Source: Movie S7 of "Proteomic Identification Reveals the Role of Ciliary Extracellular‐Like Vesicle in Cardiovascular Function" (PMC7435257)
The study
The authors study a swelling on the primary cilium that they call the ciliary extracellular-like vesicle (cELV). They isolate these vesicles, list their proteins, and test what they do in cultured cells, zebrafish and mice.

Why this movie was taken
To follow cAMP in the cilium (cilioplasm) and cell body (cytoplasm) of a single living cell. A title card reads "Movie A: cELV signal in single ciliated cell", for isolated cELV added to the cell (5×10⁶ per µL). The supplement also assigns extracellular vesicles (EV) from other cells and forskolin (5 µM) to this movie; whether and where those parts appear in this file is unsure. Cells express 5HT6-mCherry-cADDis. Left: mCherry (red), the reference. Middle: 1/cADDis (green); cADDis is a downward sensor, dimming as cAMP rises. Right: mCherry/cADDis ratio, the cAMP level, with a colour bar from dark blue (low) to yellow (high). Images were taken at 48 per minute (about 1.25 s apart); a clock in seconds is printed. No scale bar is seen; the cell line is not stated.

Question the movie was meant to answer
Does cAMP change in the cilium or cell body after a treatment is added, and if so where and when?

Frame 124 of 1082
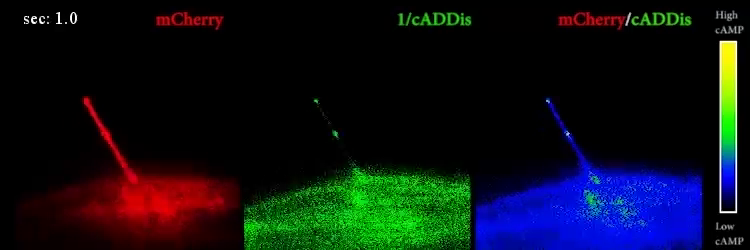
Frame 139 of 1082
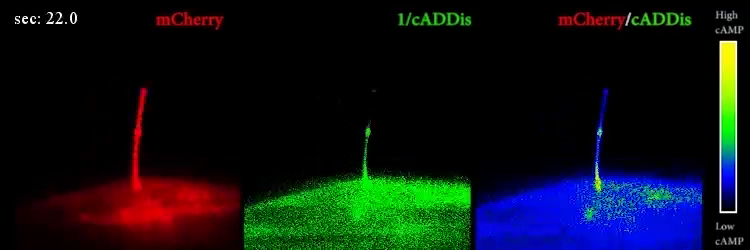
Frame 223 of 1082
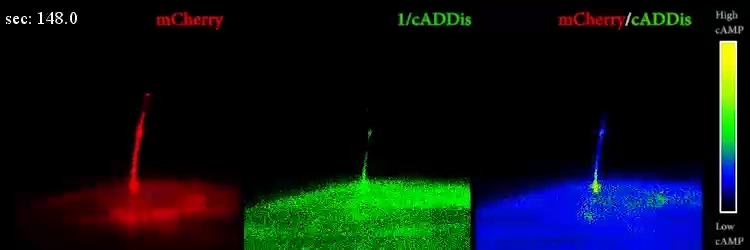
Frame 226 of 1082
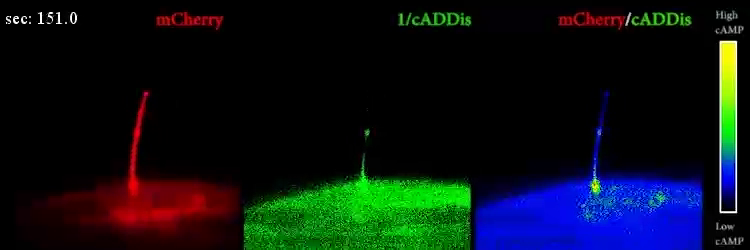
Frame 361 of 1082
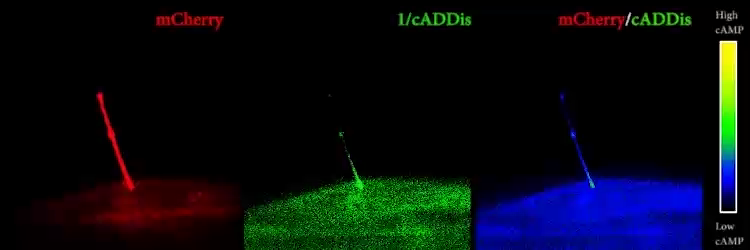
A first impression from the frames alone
The raised cAMP signal stays confined to the ciliary base for about two minutes after cELV, and the base stays above the cytoplasm to the end. Seen: the base goes from low ratio at 1 s to the upper scale at 22 s and stays there to 151 s while the distal shaft stays low. When every cytoplasmic speck disappears at the image-wide step by 154 s, the base alone still stands out (184-325 s) and then sinks slowly. Known: free cAMP should cross a cilium in under a second. Inference: synthesis near the base with strong breakdown or PKA buffering, or a proximal zone with different sensor behaviour. It is notable because the cilium appears to lead the cell body here, the reverse of the forskolin cell. Limits: one cell, no vehicle control, and onset coincides with a change in posture and focus.

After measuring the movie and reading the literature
CAMP colour glows at the cilium base
In the one cell filmed, adding ciliary vesicles is followed by about two minutes of high displayed cAMP at the base of the cilium, which the authors already report, but the jump comes as the cilium swings and sharpens, so its cause cannot be settled from the movie.

The tests that would decide this (vehicle addition, a cAMP-dead sensor, raw unclipped channels) are absent from the paper and cannot be run on a colour-mapped movie. Everything here rests on one cell.

What is seen: after ciliary vesicles are added, the false-colour cAMP map lights up at the foot of the cilium. The base reads 0.23 before, 0.30 in the first seconds, and 0.72 from 22 to 151 s, above 0.5 in 44 of 44 frames; the distal shaft exceeds 0.2 in none, and the cytoplasm stays near 0.17. After an image-wide step at 154 s the base sinks.

The claim that the base 'stays above the cytoplasm to the end' needs narrowing. It was above in 17 of 17 frames before treatment, and its final value, 0.27, is close to its start. The base-to-cytoplasm ratio does end higher (2.07 against 1.37), mainly because the cytoplasm dropped at the step.

The onset is not clean. In the same two samples the cilium swings from -14 to +3 degrees, narrows, and brightens in mCherry, which does not sense cAMP. Many base pixels reach the display ceiling. The '1/cADDis' panel is black where there is no sensor, so a dim tip may simply read as low. The forskolin cell has the same warm base and cold tip, and its big jump is a whole-frame step, so asking which compartment leads is unsafe.

Several measurements oppose an optical reading. At equal displayed red and green, plateau base pixels read higher than cell or earlier base pixels. Frames with matched tilt, or matched mid-shaft sharpness and brightness, still read 0.64-0.79 in the plateau against 0.28-0.40 just before. Focus at the base itself could not be matched. I therefore put an appreciable optical and display contribution at 55% and a genuine proximal rise at 40%. A gradient held by local synthesis and breakdown is untested; FRET studies find no cAMP barrier at the cilium, though blocking phosphodiesterases can raise ciliary cAMP first.

The authors were there first. Their supplement says the increase was more prominent in the cilioplasm, 'particularly at the base of the cilia', citing this movie. Figure S6a shows this cell with a warm base at 40, 120 and 195 s and a blue one at 353 s; Figure S7a plots an N=3 ciliary plateau to about 150 s with slow decline. Only the base-to-tip profile is unprinted. I score it low.

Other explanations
A. Genuine proximal ciliary cAMP rise after cELV, about 40%. For: the four results just listed, cytoplasm flat in this cell, and published N=3 ciliary traces that rise with little mCherry change while EV traces are flat. Against: one filmed cell, movement and focus change at onset, clipping, no vehicle or dead sensor, similar gradient with forskolin (1 of 1), published cytoplasmic trace rising at a similar rate. 
B. Within A, a standing gradient kept by basal synthesis with phosphodiesterase or PKA buffering, about 5%. Untested here. Against: cAMP diffusion of 136-780 um2/s and FRET work finding no barrier at the cilium. For: IBMX raised ciliary before cytosolic cAMP in MIN6 cells. 
C. Different sensor behaviour in the proximal zone (pH, concentration, pocket), about 5%; no evidence either way. 
D. Cilium leads cell body, reverse of forskolin: not established. The cytoplasm here never rises, and the forskolin cell's main jump is a whole-frame step (cell green 76 to 145 in one kept step at frames 859-861, halving at 945-947). That cell body did begin to warm slightly earlier (green 64 to 76, frames 853-859), so a body response cannot be excluded.

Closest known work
Nearest: PMC7435257 (source, opened), same cell, states the basal prominence and plots the ciliary plateau; left unprinted is only the measured base-to-tip profile. PMC6484033 (opened in passages): same sensor and side view, ciliary cAMP microdomain; vasopressin and forskolin raise both compartments, tolvaptan the cilium only; passages read report no base-to-tip gradient. PMC11914567 (opened): no cAMP barrier at the islet-cell cilium; different sensor and stimuli. PMC3732291 (opened): cilia not a significant barrier to cAMP. PMC10226274 (review, opened): ciliary cAMP compartments and diffusion limits. PMC10676271 (abstract only): cAMP-rich EVs raise cAMP in recipient cells; no cilium in the abstract opening.

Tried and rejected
First tracer lost the tilted cilium before frame 139; discarded, replaced and overlay checked. First forskolin profile used wrong panel offsets; redone with fitted offsets 237 and 472 px. Ratio as mere product of displayed red and green: rejected as full explanation. Tilt alone, and mid-shaft focus alone, as drivers: rejected. Focus at the base: not testable, ranges barely overlap (1 frame). Movie S6 is calcium and sodium, so no test.

